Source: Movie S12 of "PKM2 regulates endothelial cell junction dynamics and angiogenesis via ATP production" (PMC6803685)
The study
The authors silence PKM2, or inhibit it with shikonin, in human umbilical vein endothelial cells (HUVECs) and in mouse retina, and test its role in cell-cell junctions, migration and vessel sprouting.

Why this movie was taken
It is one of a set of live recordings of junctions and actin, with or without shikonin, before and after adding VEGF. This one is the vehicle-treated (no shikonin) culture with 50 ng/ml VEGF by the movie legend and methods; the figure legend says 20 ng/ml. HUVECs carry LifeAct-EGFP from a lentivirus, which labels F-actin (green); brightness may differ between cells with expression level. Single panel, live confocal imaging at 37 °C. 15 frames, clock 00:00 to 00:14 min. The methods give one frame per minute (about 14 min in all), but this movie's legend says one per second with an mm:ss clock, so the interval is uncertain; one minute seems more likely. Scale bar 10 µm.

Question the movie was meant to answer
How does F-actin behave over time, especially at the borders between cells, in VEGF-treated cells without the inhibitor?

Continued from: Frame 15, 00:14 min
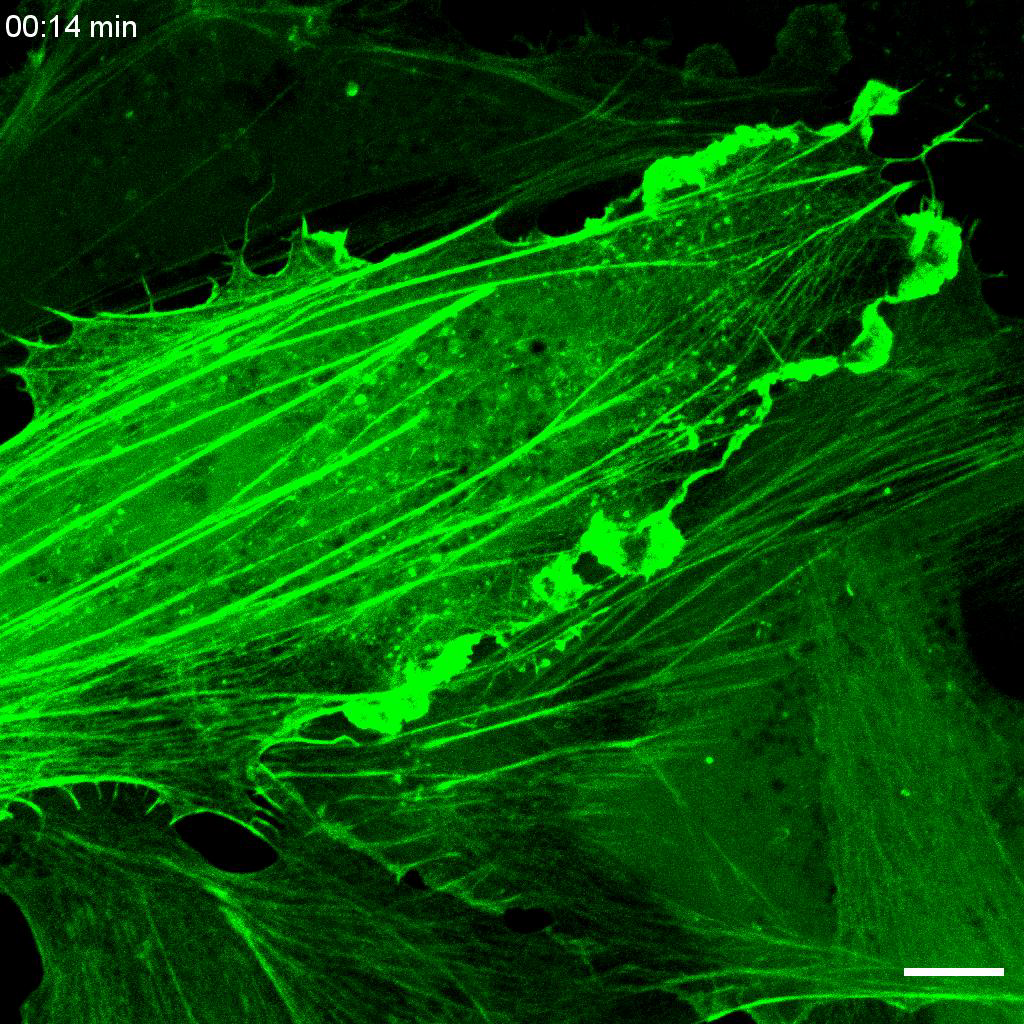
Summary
These HUVECs combine two actin systems: stable contractile stress fibres, and border networks that assemble and collapse repeatedly, probably through Arp2/3-driven branching. The protrusions fit junction-associated intermittent lamellipodia (JAIL), although the largest ruffles exceed the usual 1–5 µm (PMC7815704). At 00:00, LifeAct-EGFP showed long parallel stress fibres in the central cell, with spikes and bridged gaps at its borders. From 00:02 to 00:06, small ruffles patched some openings while others widened; several collapsed, but one compact patch near the three-cell corner persisted. By 00:08 it was growing into the largest ruffle as protrusions appeared along most of the lower-right border. At 00:10 they formed dense, advancing ruffles, and the upper edge and narrow end were active too. The largest hollowed at 00:12 and broke apart by 00:14, while others grew toward the narrow end. The stress fibres kept their layout, so the cell remodelled its edges without dismantling its scaffold. Coverage was selective: the slit-like lower-right gaps and one corner hole were covered, neighbouring corner slits were covered and then reopened, and the large oval gap shrank by about a quarter but stayed open.

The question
The movie answers this partly. Border F-actin is highly dynamic: scattered spikes and small ruffles (00:00–00:06) give way to broad ruffling (00:08–00:10), then redistribution and partial collapse (00:12–00:14). Stress fibres are comparatively stable. Comparing 00:04, 00:10 and 00:14 shows this best. Movie S11 records the same cells without VEGF for 14 minutes: small ruffles and a late rounded one appear, but no comparable border-wide ruffling. That supports the legend's claim of more, larger and longer-lived JAIL with VEGF, and shows that ruffling itself does not need VEGF. It is one field, however, with a focus shift at the start of this movie, and time in the dish or repeated light exposure could contribute. The shikonin-plus-VEGF recording (S14) comes from another field and still shows ruffles, so the effect of PKM2 inhibition needs counts across cells. Without VE-cadherin, restored adhesion cannot be shown. S11 uses the same clock at one frame per minute, which, with the observed speeds, favours minutes here.

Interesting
First, the central cell switched from scattered ruffles to activity along most of its visible margin (00:08–00:14). This could reflect VEGF raising Rac activity: in other HUVECs, blocking Rac or Arp2/3 stops JAIL, and VEGF raises VE-cadherin remodelling within 10–20 min in some cells (PMC5738342). I am confident of the switch, not the cause; light stress could contribute, and Lifeact causes dose-dependent artefacts (PMC6397297). A Rac biosensor, VEGFR2 inhibition, lower light doses and quantification across cells would test this.

Second, F-actin puncta gathered behind ruffles by 00:10, and many faded by 00:12. They may be macropinosomes, a major route for VEGFR2 uptake under VEGF (PMC8145957), or ruffle debris. Confidence is low to moderate. Fluorescent dextran uptake, EIPA, and labelled VEGFR2 or VE-cadherin would distinguish these.

Third, the oval gap was already present and growing without VEGF (about 38 to 48 µm² in S11), then shrank from about 43 to 32 µm² here without closing. Its smooth actin edge may bear tension, or ruffling may simply not reach it. Persistence is clear; the mechanism is a guess, and one gap cannot show a VEGF effect. Laser-cutting the edge, ROCK inhibition and local photoactivation of Rac could separate these explanations.

